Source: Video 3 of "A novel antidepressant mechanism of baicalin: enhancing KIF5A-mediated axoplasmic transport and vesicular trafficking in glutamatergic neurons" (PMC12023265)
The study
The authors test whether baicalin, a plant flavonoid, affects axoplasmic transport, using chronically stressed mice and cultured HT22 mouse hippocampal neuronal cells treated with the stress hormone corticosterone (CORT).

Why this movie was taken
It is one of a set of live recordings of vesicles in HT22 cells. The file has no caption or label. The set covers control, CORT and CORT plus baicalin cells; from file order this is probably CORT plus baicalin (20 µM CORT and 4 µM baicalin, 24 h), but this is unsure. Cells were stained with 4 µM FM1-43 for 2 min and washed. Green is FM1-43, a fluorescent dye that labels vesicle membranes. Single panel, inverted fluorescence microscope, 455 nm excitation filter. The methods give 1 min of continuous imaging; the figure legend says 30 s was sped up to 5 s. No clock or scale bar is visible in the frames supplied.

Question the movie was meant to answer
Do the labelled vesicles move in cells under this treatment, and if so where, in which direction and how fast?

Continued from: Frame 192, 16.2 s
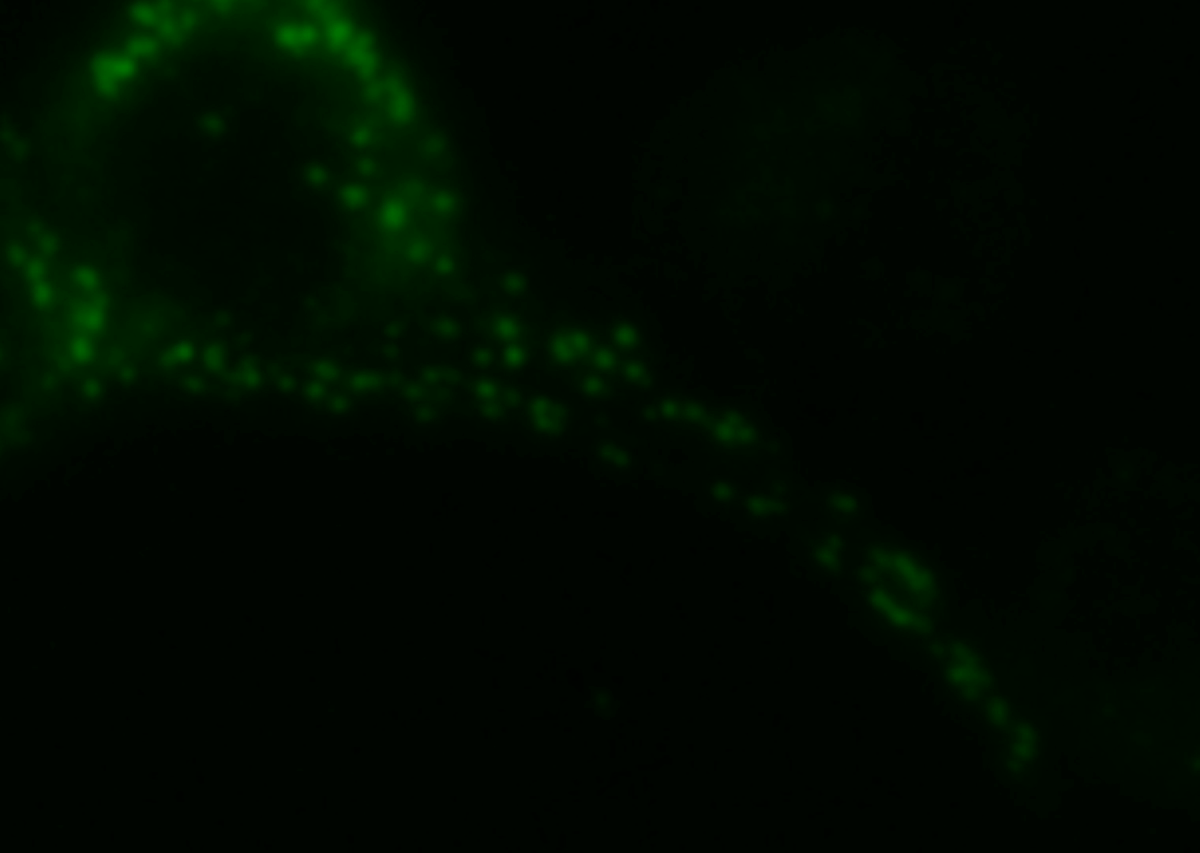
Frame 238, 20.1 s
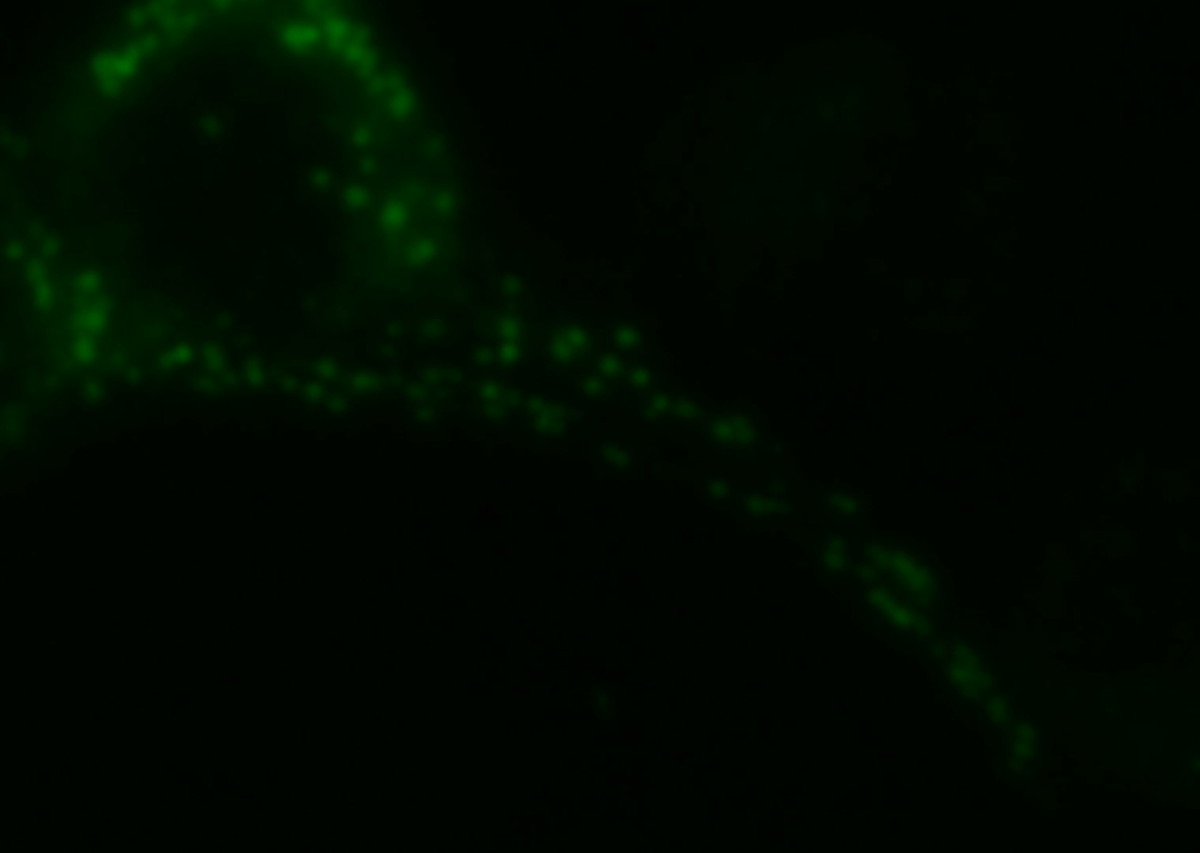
The FM1-43-labelled organelle that had been creeping inward from where the process leaves the cell body now reaches the perinuclear group. It closes on a nearly stationary neighbour, moving a little more than its own width toward the nucleus, until the two touch as one elongated spot. Inward movement over three successive intervals strengthens the case for slow motor-driven transport, perhaps by dynein, although microtubule polarity is not shown. The pair may be docking or fusing, as endosomes and lysosomes do in other cells, or may simply overlap at this resolution.

Its former partner stays near the base of the process. The fainter organelle that split from the basal cluster also keeps moving inward, by nearly its width, while a few in the upper row and one just before the far cluster edge outward. That cluster keeps its two parallel strands, with dimmer signal joining their ends. Inward and outward movements thus coexist, and a treatment effect still cannot be judged.

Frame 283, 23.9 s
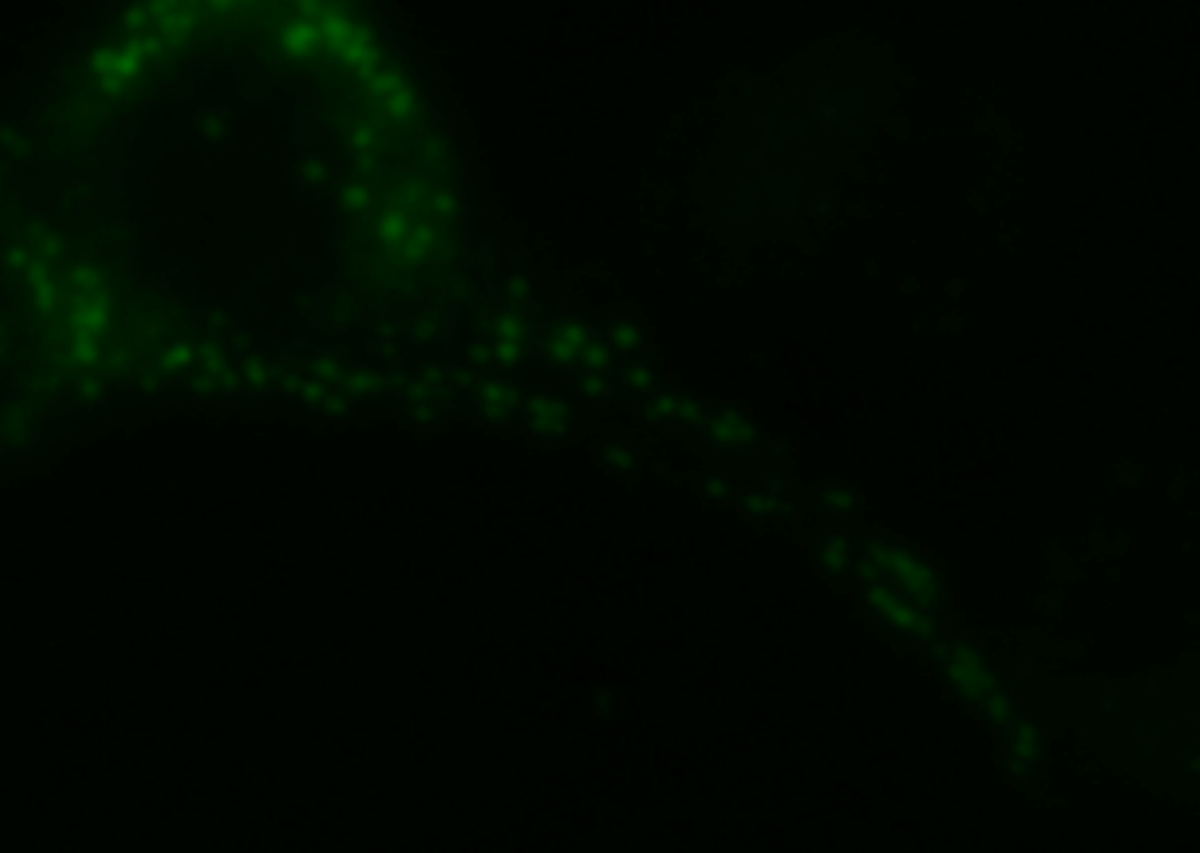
One of the two FM1-43-labelled organelles that had met beside the nucleus makes a quick excursion and comes back. From about 21 s it leaves its partner and moves some one and a half of its own widths farther inward, touching the bright perinuclear organelle at about 22.6 s, then returns beside its partner by about 23.7 s. The meeting was therefore contact or overlap, not fusion. Movement out and back this fast fits alternating motor pulls, or recoil on a tether, better than slow creep.

The bright organelle itself creeps toward the base of the process by a little under half its width. An organelle at the nuclear edge drifts a little farther over the nucleus while its nearest neighbour stays put. In the proximal process, one organelle moves inward and joins the edge of a nearby cluster while most around it barely shift, and along the lower edge of the cell body another creeps toward the process.

The far strands keep their arrangement. Cargo is redistributed locally in both directions, and a treatment effect remains untested.

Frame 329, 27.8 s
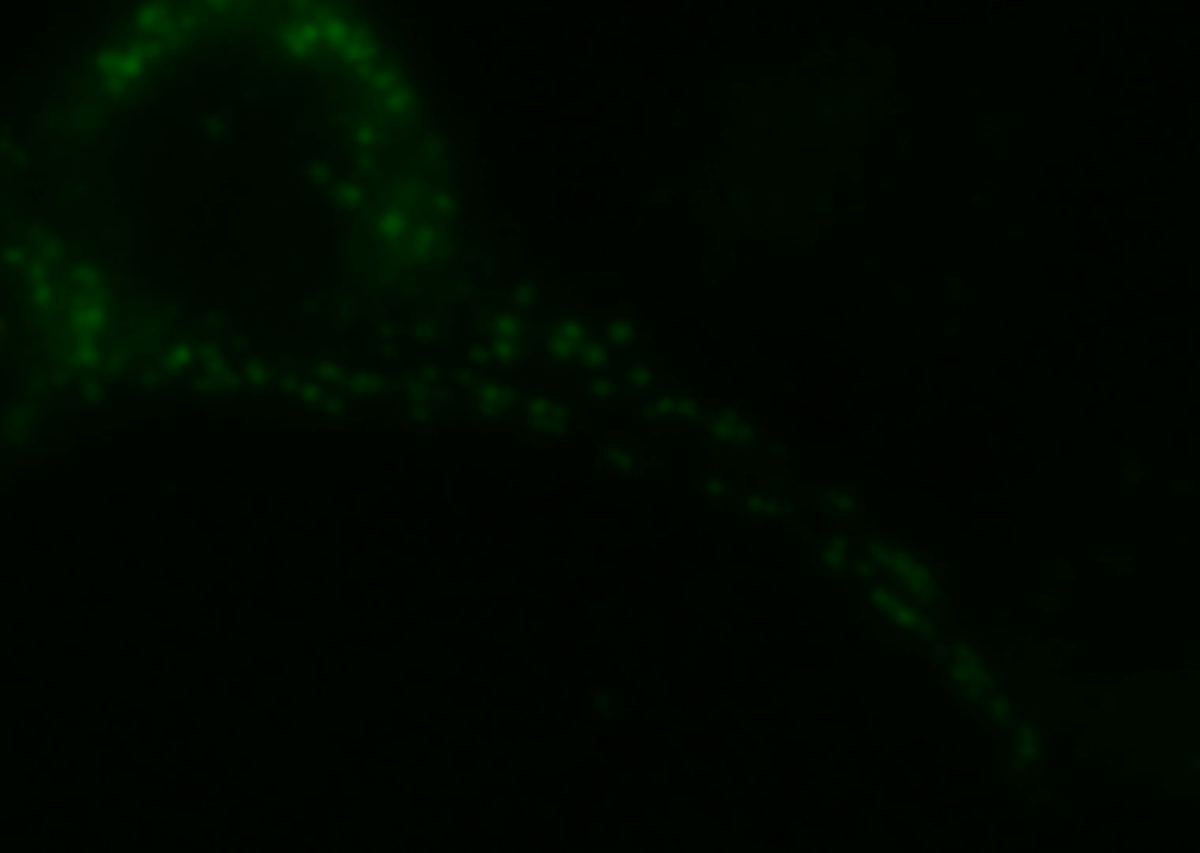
The FM1-43-labelled organelles keep shuffling locally. The isolated organelle at the base of the process, which had paused for much of the last intervals, moves outward again by about half its width, so its outward travel comes in bouts between pauses and small returns. That pattern fits intermittent motor pulling. At the nuclear edge, the organelle that had been drifting over the nucleus turns back while its nearest neighbour moves toward it, each by a fraction of its width, and they end closer but still separate; confined diffusion would look the same as alternating pulls there.

In the proximal process, a faint organelle between the two rows edges outward by more than half its width, while one at the outer end of a nearby cluster slips slightly the other way, so whole-cell drift cannot explain both. The pair beside the nucleus stays side by side, and the bright organelle next to it hardly moves. The far strands keep their arrangement. A treatment effect still cannot be judged without the control cells.

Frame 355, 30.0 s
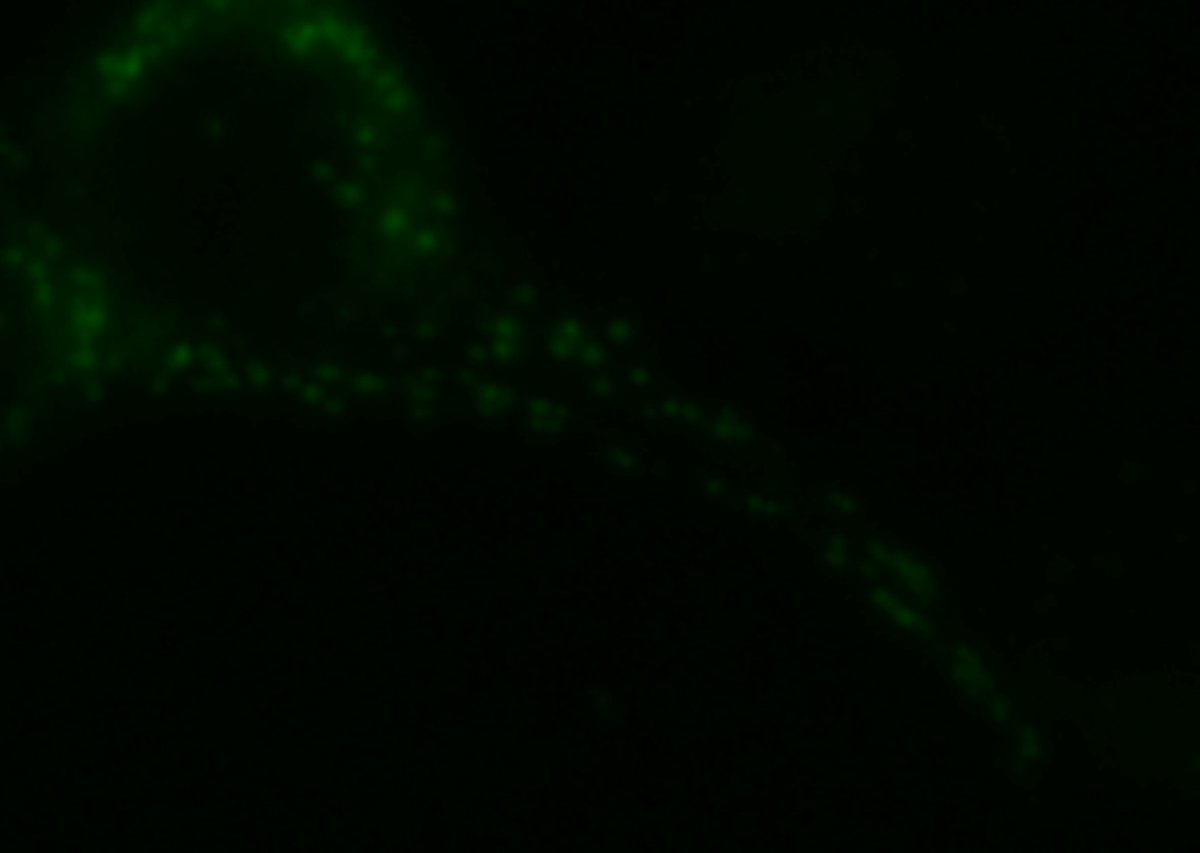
Most FM1-43-labelled organelles are now nearly paused, but the pair beside the nucleus, on the side facing the process, draws together into one compact spot. The two lobes close over the interval and are no longer resolved at the end, leaving a clear gap to the bright organelle next to them. They could be docking or fusing; since organelles here have met and parted before, overlap is as likely. The pair at the nuclear edge stops closing, so its approach does not lead to visible docking. At the base of the process two clustered organelles draw slightly closer, while the far strands keep their arrangement.

Playback has reached 30 s, so a sixfold speed-up would imply 180 s, well beyond the stated 1 min of imaging; about twofold would fit that minute. Overall, most visible cargo moves slowly and locally, while a few organelles run several widths, outward as well as inward, without clear net flow. Speeds in µm/s and any treatment effect need a scale, a clock and control cells.

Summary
This HT22 cell has internalised FM1-43 into organelles, probably endosomes and lysosomes, around the nucleus and along one process. Motors, tethers and crowding presumably determine how far each travels.

Most bright organelles hold position or creep by less than a width or two, while a few make directed runs. A new camera image appears only about every half second of playback, so moments of complete stillness in the first 4 s are repeated exposures, not pauses. In that time a dim organelle moved inward along the middle of the process (0–1.6 s), met another, and one then ran outward (from 4.2 s). The clearest run is outward: an organelle left a bright punctum in the upper row at about 7 s, passed another going inward (about 9.5 s), and stopped beside a bright pair by 14.8 s, eight of its own widths away. At the base of the process two organelles moved inward: one reached the perinuclear group (10–20 s), and one that split from a bright cluster travelled about four widths. The isolated punctum ended about two widths farther out, moving in bouts. The far clusters stayed in place, and most organelles were nearly paused by 30 s.

The labelled pool dimmed smoothly throughout, losing about two thirds of its signal around the nucleus and three quarters in the process. The other two recordings of the set fade similarly, so photobleaching is more likely than release.

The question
The movie answers partly. The labelled organelles move, mainly around the base and the proximal and middle process, in both directions and without clear net flow. The fastest cover about one to two widths per second of playback; the long outward run averages about one width per second; the basal creepers are several times slower. If the stated minute of imaging fills this 30 s file, playback is about twofold, but without a clock or scale bar I cannot give µm/s. Treatment identity is unsure. The other recordings are unlabelled single cells, one with visible displacements and one with mostly stationary bright organelles, so they cannot show whether baicalin changes transport.

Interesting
Two organelles passed each other in opposite directions within one narrow strip of the proximal process. Opposing motors on parallel microtubules, or mixed microtubule polarity, could explain this; bulk flow could not. I am confident of the crossing, but not of the motors. Tracking with a plus-end marker such as EB3, then inhibiting dynein or depolymerising microtubules, would test this.

Organelles beside the nucleus met, parted, with one making a quick excursion and return (about 21–24 s), then closed into a single spot by 30 s. This may be repeated docking that ends in fusion, or chance overlap. Two-colour labelling with content mixing, at higher resolution, would tell.

Organelles form two rows with a dye-poor core, and one far cluster holds two parallel strands throughout. Cargo may skirt a microtubule bundle or a large unlabelled organelle, or the strands may be tubular endosomes. The arrangement is clear; its meaning is a guess. Confocal imaging with tubulin, mitochondrial, Rab and LAMP1 markers would help.

Neighbouring cells hold very little FM1-43. They may internalise less membrane, or lie out of focus or be unhealthy. I am moderately sure the difference is real. Z-stacks with a second endocytic tracer and a viability dye would distinguish these.

